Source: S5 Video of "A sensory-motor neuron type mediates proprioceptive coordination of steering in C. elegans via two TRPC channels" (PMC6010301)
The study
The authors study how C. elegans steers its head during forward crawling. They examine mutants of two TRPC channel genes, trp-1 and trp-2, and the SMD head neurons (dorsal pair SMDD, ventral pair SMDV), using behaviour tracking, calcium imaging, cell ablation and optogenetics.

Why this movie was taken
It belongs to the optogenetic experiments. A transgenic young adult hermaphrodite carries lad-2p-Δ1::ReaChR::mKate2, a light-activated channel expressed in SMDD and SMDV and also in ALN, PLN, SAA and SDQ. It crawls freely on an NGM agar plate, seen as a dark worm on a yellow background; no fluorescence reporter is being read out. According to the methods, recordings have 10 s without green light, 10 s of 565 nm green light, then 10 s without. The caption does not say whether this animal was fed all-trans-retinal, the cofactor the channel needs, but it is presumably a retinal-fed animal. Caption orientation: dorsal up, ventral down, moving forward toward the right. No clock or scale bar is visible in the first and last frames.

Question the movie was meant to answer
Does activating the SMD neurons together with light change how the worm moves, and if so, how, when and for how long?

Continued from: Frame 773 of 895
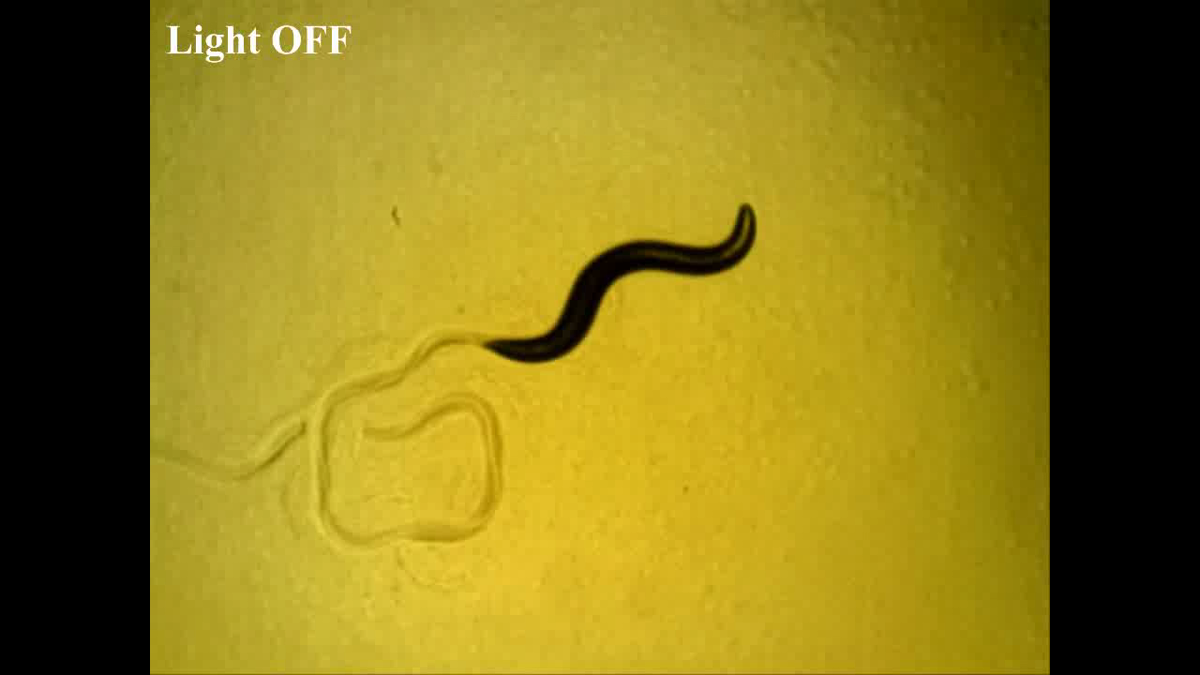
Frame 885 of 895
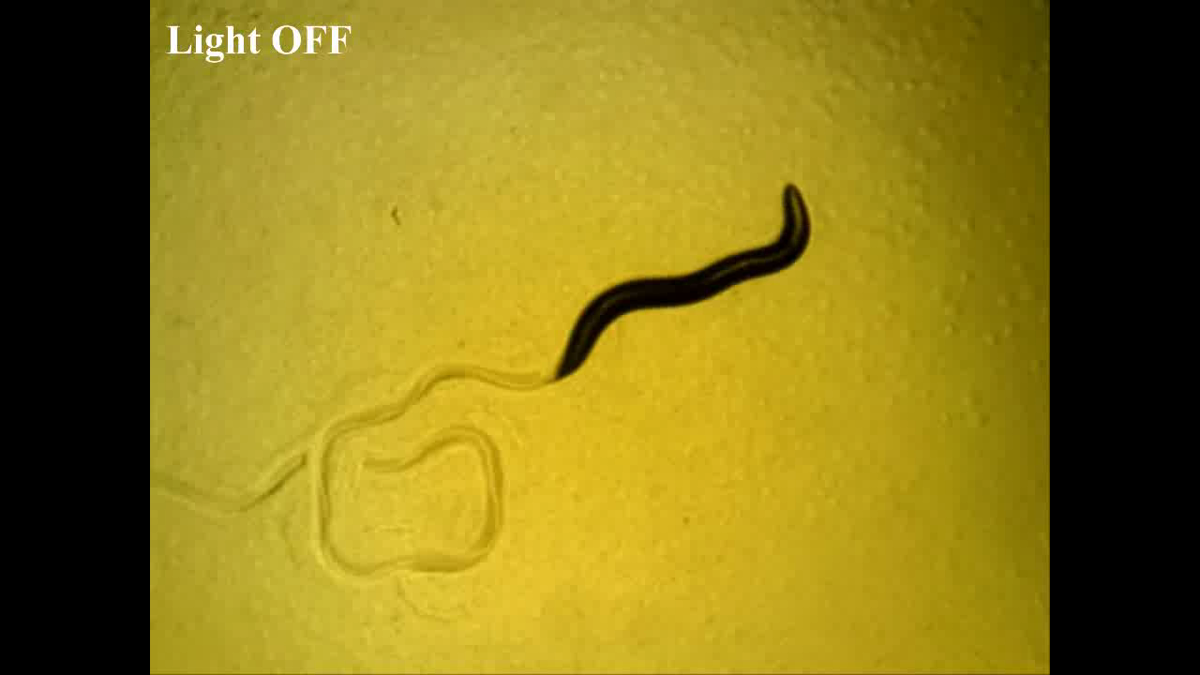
With the light off, the head circuit makes a dorsal-ventral-dorsal cycle that leans somewhat dorsally. The hook opens by frame 792, the nose tips ventrally from about 800 and reaches a moderate ventral bend of about 70 degrees near 821, then turns dorsally by 848 and curls steeply, to about 90 degrees, through 885. SMDD and other dorsal head motor neurons probably slightly outweigh their ventral counterparts here, the reverse of the illuminated circling.

The previous dorsal bend enters the trunk but flattens after about frame 829, leaving midbody nearly straight, so my survival test fails and "balanced" recovery was too simple. Flattening also accompanied the early stall before light. Here too crawling fades, first to about its average before light as the hook opens and then to about 4% of body length per second after 829, so weak propulsion can probably erase a bend without SMD activation.

Deep ventral hooks remain absent almost 9 s after offset, if the movie spans 30 s, and the fast crawling seen under light is gone too. This supports a reversible, light-linked ventral bias without halted crawling, but one animal cannot exclude chance turning or assign the effect to SMD alone.

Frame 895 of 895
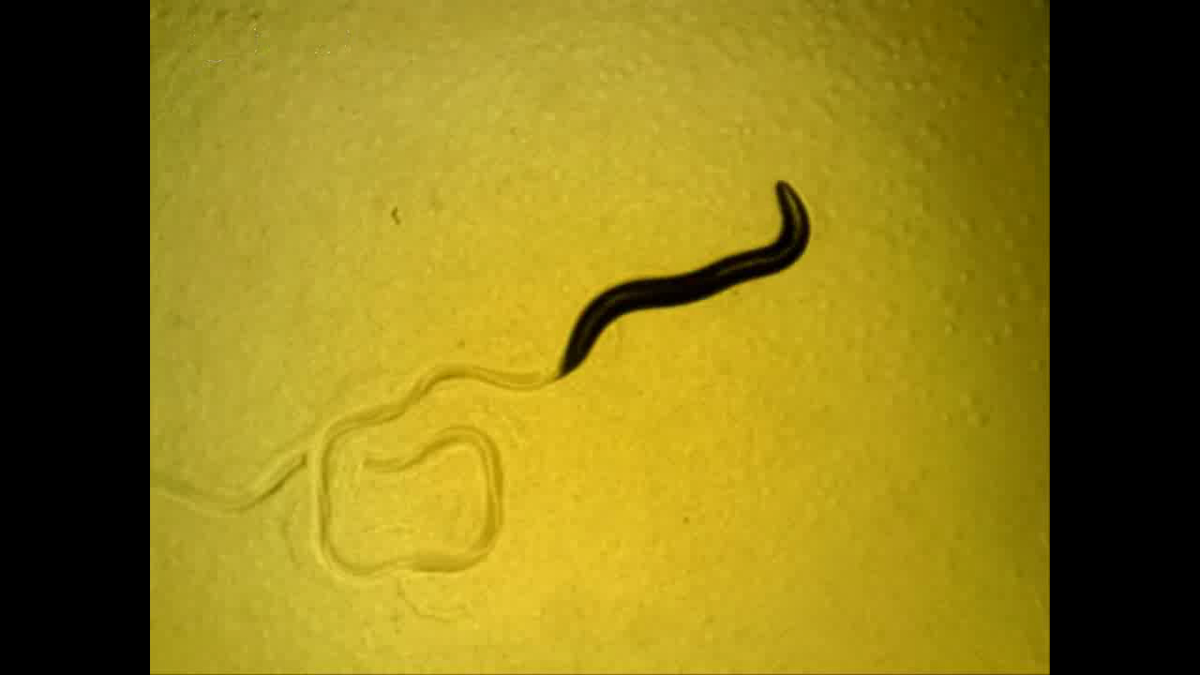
The head circuit is still driving its dorsal swing with the light off. The nose tilts back beyond a right angle to the neck, mostly by frame 888 and only slightly more by 895, so dorsal head muscle, probably with SMDD input, is nearing or holding its peak contraction. The tail slips only a little way along its groove and midbody stays nearly straight, so this deep head bend again forms with little propulsion. The label fades without the body brightening, so no second stimulus begins.

The agar keeps the record of the response: the track enters along shallow bends, makes a squarish loop whose corners match the four ventral turns under light, then leaves along shallow bends again. ReaChR activation thus probably biased head steering ventrally within about half a second and for most of the illumination, without stopping alternation or forward waves; crawling and head swings were also faster under light. Why joint drive favours the ventral side, and how much SMDV rather than SAA contributes, this movie cannot tell.

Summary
Head and neck muscles alternate dorsally and ventrally under SMD and other head motor neurons, while the trunk circuit passes bends tailward to push the worm forward. Times assume the movie spans 30 s.

Before light (0 to about 10.4 s), the worm crawled forward with irregular head swings of similar depth to both sides (about 70 to 110 degrees). It averaged 8% of body length per second, with two near-stalls and one faster burst.

Light came on during a spontaneous ventral swing. That swing deepened within about 0.3 to 0.5 s into a hook of about 190 degrees, and three more deep ventral turns followed, near 15, 17 and 19 s (about 190, 180 and 130 degrees). Dorsal swings between them reached only 30 to 60 degrees and flattened in the trunk. Forward waves continued and sped up, to about 18% of body length per second, so the worm travelled a ventral loop.

A dorsal swing that partly survived behind the head broke the circling at about 19.5 to 20.3 s, before light ended at about 20.9 s. Afterward no deep ventral hook appeared, ventral bends returned to ordinary depth, and dorsal bends matched or slightly exceeded them. Crawling stayed fairly fast for about 4 s, then slowed to near 4% of body length per second at the end.

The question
Partly answered. During light, this worm kept crawling forward, roughly twice as fast as its average before, and turned repeatedly toward its ventral side, tracing roughly a full circle. The turning was visible by frame 323, about 0.4 s after onset, and lasted about 9 s. It weakened from the fourth turn (frame 573) and broke at frame 578, roughly 1.5 s before offset, and did not return afterward. Frames 348, 445, 503 and 569 show the turns, 455 shows continued crawling, and the loop track at 735 and 895 records the path. Carry-over could explain only the first turn. In other work joint SMD photostimulation also increased reorientations, and retinal-free controls did not respond (PMC8626090). Here one animal, without a retinal-free control or SMD-only expression, cannot exclude a chance turning bout, a response to light itself, or effects of SAA, ALN, PLN or SDQ.

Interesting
The ventral bias weakened while light was still on: successive ventral bends shrank from about 190 to 130 degrees, and the last swing begun under light reached about 100. ReaChR desensitization, transmitter depletion or circuit compensation could explain it, as could chance. Confidence is moderate for the decline and low for the cause; longer illumination with calcium imaging in SMDD and SMDV would test it.

Crawling and head swings sped up together. Ventral bends peaked about 5 to 6 s apart before light, about 3 and then 2 s apart under it, and 3 to 4 s apart afterward, and crawling speed doubled, rising within about half a second of onset and still high when turning weakened. Joint depolarization might speed the head oscillator, SAA or other labelled cells might promote forward drive, or the worm might be escaping light. Confidence is high that this animal sped up and low for the cause, because it also had a fast burst before light; tracking many worms with and without retinal would test it.

Dorsal bends flattened in the trunk during circling while ventral bends persisted. Weak dorsal head bends may give the trunk too little curvature to pass on, or SMD processes may act along the body. Confidence is moderate for the pattern and low for the cause, because a dorsal bend also flattened after light, when crawling was slow. Speed separates the two cases: under light, flattening came with fast propulsion. Illuminating only the head, or only the trunk, would separate these explanations.

